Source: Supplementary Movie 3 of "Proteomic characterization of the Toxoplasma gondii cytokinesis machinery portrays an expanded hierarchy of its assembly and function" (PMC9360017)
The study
Toxoplasma tachyzoites divide by building two daughters inside the mother. A ring, the basal complex, sits at the basal edge of each daughter scaffold. The authors map its proteins and disrupt several of them, including one named BCC4.

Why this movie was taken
It is the treated half of a pair; Movie 2 is the untreated control. Live parasites inside human fibroblasts carry BCC4 fused to an auxin-inducible degron (BCC4-mAID-3xMyc). Auxin (IAA, 500 µM) was added 2 h before t = 0 to degrade BCC4. Green is YFP-MORN1, tagged at its own gene; MORN1 is a scaffold protein known from the basal complex, the spindle pole (centrocone) and the apical end of the cytoskeleton. Vacuoles of two or four dividing parasites were chosen. Airyscan imaging at 37 °C, one image every 3 min; single panel. The usable frames shown run from 129 to 144 min on the printed clock; whether that clock matches the paper's t = 0 is not stated. Scale bar 2 µm.

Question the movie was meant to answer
How does the MORN1 signal behave over time in dividing parasites when BCC4 is targeted for degradation?

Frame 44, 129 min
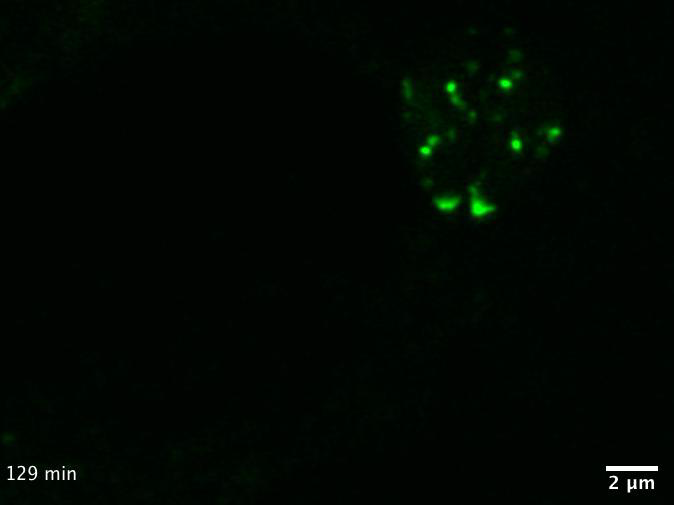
Each Toxoplasma tachyzoite divides by endodyogeny, building two daughters inside itself. Each daughter grows as a scaffold of membrane sacs and microtubules, with the basal complex as a ring at its growing edge. In normal budding this ring travels basally as the scaffold lengthens, then narrows to close the daughter's rear end. MORN1 is an early part of that ring and also marks the centrocone, where the spindle meets the nuclear envelope, so YFP-MORN1 reports both division structures and nuclear poles. Auxin should make the parasites destroy degron-tagged BCC4, testing whether the ring stays intact without it; BCC4 loss itself is not visible here.

Two mothers are dividing here, and their daughter rings appear to have broken up already. Two broad accumulations at one end are the mothers' basal complexes; two faint dots at the opposite end, present since the recording began, are probably their apical ends. The four compact foci are very probably centrocones, two per mother, because each nucleus's single focus split in two by about 24 min. Open rings beside them came apart into pieces between about 48 and 72 min. Most weaker patches are probably those pieces, though some could be daughter apical ends, and the short extension on one basal complex continues a piece that reached it by about 105 min. Rings that assemble and then break are known from parasites lacking BCC4 or MORN1 (PMC9103881), so this fits BCC4 loss without proving it.

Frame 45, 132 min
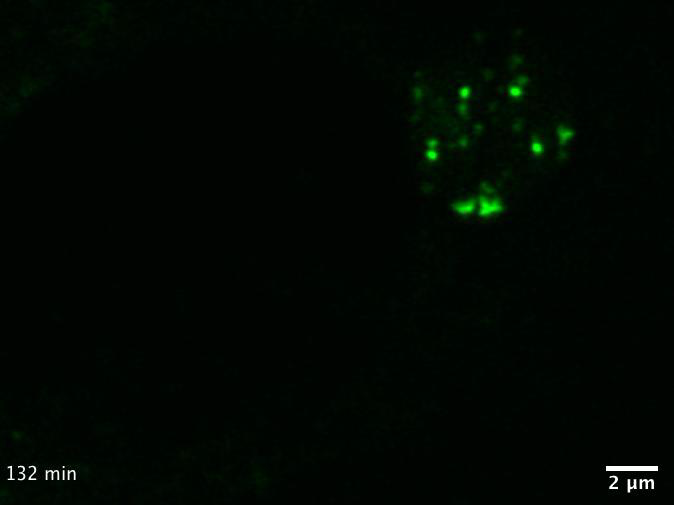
The mothers' division structures shift position while budding shows no advance. In one mother the two centrocones turn by about 10° while keeping their 2.3 µm spacing, so the more basal one moves about half a micrometre further from the neighbouring mother's equivalent, from 3.5 to 4.0 µm. Sister poles at a fixed distance suggest that nuclei and daughters are being repositioned together, not that the spindle poles are separating further. The mothers' basal complexes also come about 0.3 µm closer, leaving a narrow gap, so their posterior ends are probably shifting or tilting toward each other. The one with the extension now looks forked, with a fainter patch beside it; the attached ring fragment could be changing shape, but a tilted structure would look similar.

The four centrocones stay bright and compact. One weaker partner has swung around its focus, and the wedge-shaped fragment beside the turning mother comes nearer its closest centrocone, from about 1.5 to 1.2 µm. Loose pieces could shift independently like this, whereas an intact ring should move as a whole. None forms an open ring, and no constriction is evident. Three minutes is too short to call this an arrest caused by BCC4 loss.

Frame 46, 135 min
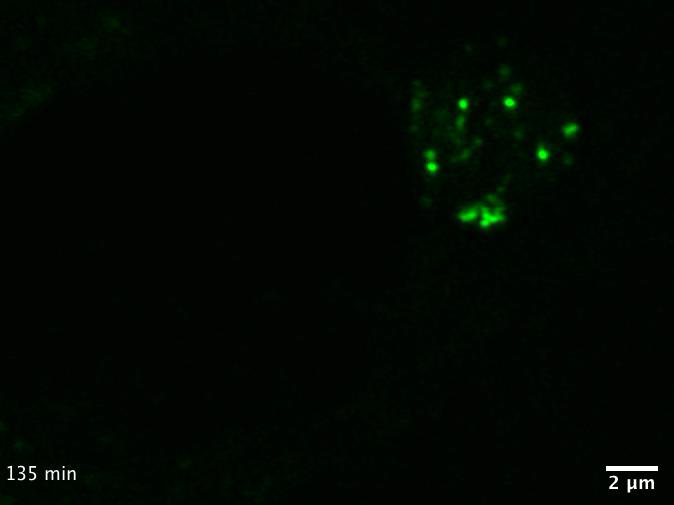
One mother's nuclear poles keep turning while the basal ends meet. Its two centrocones rotate by another 12° or so and remain 2.3–2.4 µm apart, so the two mothers' apical-side centrocones close from 2.0 to 1.8 µm while the basal-side ones part slightly. The spacing therefore holds within each nuclear pair but not between mothers, as expected if one dividing nucleus is being reoriented relative to its neighbour.

The two basal complexes now touch, and the forked one shows several small lobes, with a fainter, beaded trail running from it toward the vacuole interior. Contact need not mean fusion: these mothers' basal complexes lay joined in one band before about 72 min, so meeting again may only bring posterior ends back together. The trail is probably the ring fragment already attached there, now stretched or tilted. The lobes could be a splitting scaffold or adjacent complexes turning in a flat view.

All four centrocones stay compact. The wedge-shaped fragment has condensed into a small oval, and other patches fade or draw out into streaks without a coordinated basal advance, as loose ring pieces might. Without BCC4 itself in view, its loss remains only a possible cause.

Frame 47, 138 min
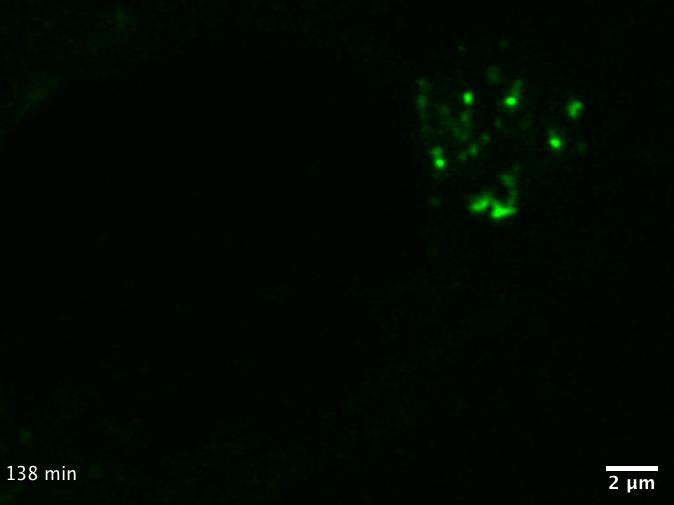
The turning of one mother's nuclear poles is fastest in this interval. Its centrocone axis swings about 15° at nearly constant spacing, and the neighbouring ring fragment swings the same way around its closest centrocone, staying about 1.5 µm away. The shared movement suggests that they are mechanically linked, perhaps through the daughter scaffold, or carried by the same shift of cell contents. The fragment has changed from an oval into a small notched hook, which would suit a remnant of a ring's wall. Earlier frames trace it back, probably, to the ring of the sister daughter, so its distance from this centrocone does not measure basal travel.

At the basal ends, the small lobes seen at 135 min have given way to one solid wedge, so those lobes were probably a passing view or a reversible deformation. The faint trail is now a more continuous curved arm, reaching about 1 µm inward to a dim patch. It is probably ring-fragment material held at this basal complex, though the wall of a tilted basal complex could look alike.

All four centrocones stay compact, so MORN1 organisation at the nuclear poles holds while the ring material is scattered. Another fragment forms a streak joined to its focus. No fragment travels basally or closes.

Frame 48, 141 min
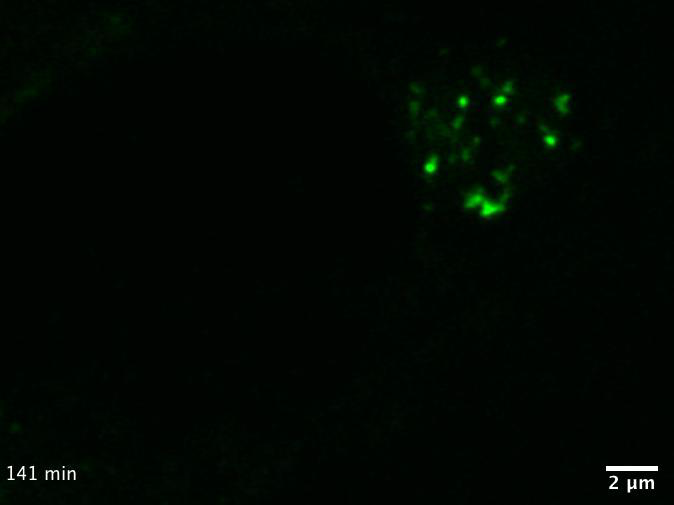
The parasites' internal rearrangement slows, with no sign that budding is moving on. The turning centrocone pair rotates only about 4°, but the two mothers' apical-side centrocones still close from about 1.7 to 1.5 µm. At the apical pole, the two faint dots that probably mark the mothers' apical ends part from about 1.6 to 2.3 µm, so the mothers seem to be splaying apart in front while their posterior ends stay in contact. The dots are dim, and this step needs a membrane marker to be sure.

The joined basal accumulations keep their solid shape, and the curved arm and its inner patch persist. The arm is therefore more likely a real MORN1-bearing structure than a momentary view, probably an attached ring fragment or part of a tilted basal complex.

The notched hook has opened into a chevron about 0.7 µm across. An incomplete piece of ring wall would suit that shape, and rotation alone could deepen the notch. It remains about 1.5 µm from the nearest centrocone. All four centrocones stay compact; one neighbour shortens from a streak into a patch while another merges with its focus, more like tilting or loose pieces than coordinated ring movement. A BCC4-dependent defect remains possible, but a pause this short does not demonstrate one.

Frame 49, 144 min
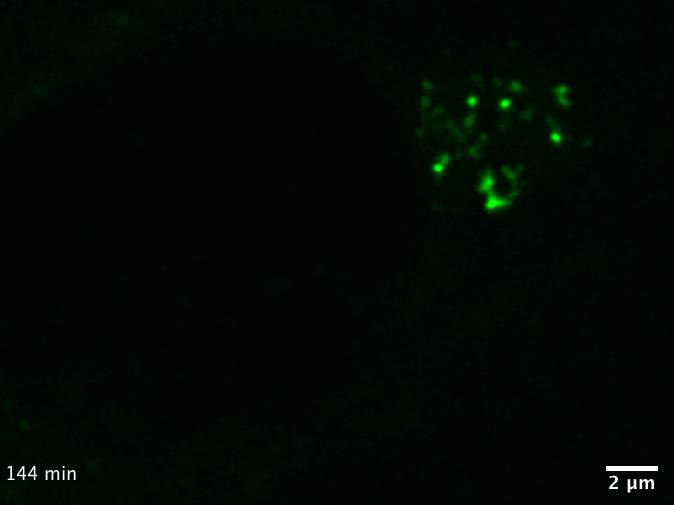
The parasites swing part of their basal MORN1 scaffold inward in its largest rearrangement so far. Relative to the centrocones, one mother's basal complex moves about 0.7 µm toward the vacuole interior but stays joined to its neighbour. With the curved arm and inner patch, the two now border a dark gap about 0.6 by 0.9 µm, open on one side. The outline resembles an incomplete ring, but each basal complex can be followed back separately, so the gap more probably lies between two mothers' posterior ends and the attached ring fragment than inside one broken ring. The dim apical dots are slightly further apart, at about 2.6 µm, and the apical-side centrocones close to 1.3 µm, so the inward swing may belong to a wider tilting of the mothers against each other.

The chevron resolves into two joined lobes about 0.4 µm apart, as expected of a curved piece of ring wall, though a splitting fragment would look alike. It lies about 1.7 µm from its nearest centrocone and has moved no further toward the basal end. All four centrocones stay compact while one merged neighbour separates again, supporting tilting or loose pieces there. Displaced basal material would suit BCC4 loss, but shape changes in a flat view cannot establish it.

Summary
Toxoplasma builds two daughters inside each mother. MORN1 helps organise the basal ring on each daughter scaffold and also marks the centrocones at the nuclear spindle poles. Earlier in the recording, two mothers split their centrocones into four and formed open daughter rings, which came apart into pieces between about 48 and 72 min. From 129 min the parasites therefore carry four compact centrocones, scattered ring fragments and the mothers' two basal complexes. The basal complexes nearly touch by 132 min and meet by 135 min. By 144 min one has swung inward, so that with a curved arm they border a gap. A nearby fragment changes from a wedge to a hook (138 min), a chevron (141 min) and two lobes (144 min).

The two sister centrocone pairs keep their spacing, at about 2.3–2.5 and 2.6–2.9 µm, but between mothers one distance falls from 2.1 to 1.3 µm and another grows from 3.5 to about 4.7 µm. One nuclear pair is therefore turning relative to its neighbour, without visible progress in budding.

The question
The movie answers this well for the rings once the earlier frames are included. MORN1 assembles into daughter rings, the rings then break while still near the centrocones, and MORN1 persists as pieces that never re-form a closed ring or visibly constrict, even by the last frame at 168 min. Centrocone MORN1 stays compact. The clearest frames are about 48–72 min for breakage and 138–144 min for displaced fragments. In the untreated control, the daughter rings mostly stay coherent as arcs and bars, leave the centrocones by about 81–96 min, and approach the mothers' basal complexes by about 132–147 min. Known work describes the same sudden breakage at the midpoint of budding without BCC4 or MORN1 (PMC9103881), so BCC4 loss is the likely cause.

It does not show BCC4 itself, and this is one vacuole against one control vacuole, whose clocks need not mark the same division stage. The daughter scaffolds are unlabelled, and a flat view cannot separate every breakage from tilting during 129–144 min.

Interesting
First, one pair of centrocones keeps its spacing while its axis rotates by about 45°, and the hook-shaped fragment swings the same way, staying 1.2–1.7 µm from the nearest centrocone. The line from that mother's presumed apical dot to its basal complex barely tilts, so nucleus and daughters may be turning inside the mother, rather than the mother turning as a unit. I am fairly confident of the rotation, but not its cause. Volume imaging with nuclear and membrane markers would test it.

Second, the basal complexes and arm border a gap at 144 min. The arm probably includes a daughter ring fragment that reached one basal complex by about 105 min, so the gap is more likely a junction between mothers than one broken ring. My confidence is moderate. Markers for the mother and daughter scaffolds would separate these.

Third, a faint beaded MORN1 line persists along one flank of the vacuole, clearest at 138 min. It lies where pieces of a daughter ring scattered from about 60 min, and is probably a row of such pieces spread along a splayed scaffold. Co-imaging tubulin or an inner membrane complex protein, with and without auxin, would help.

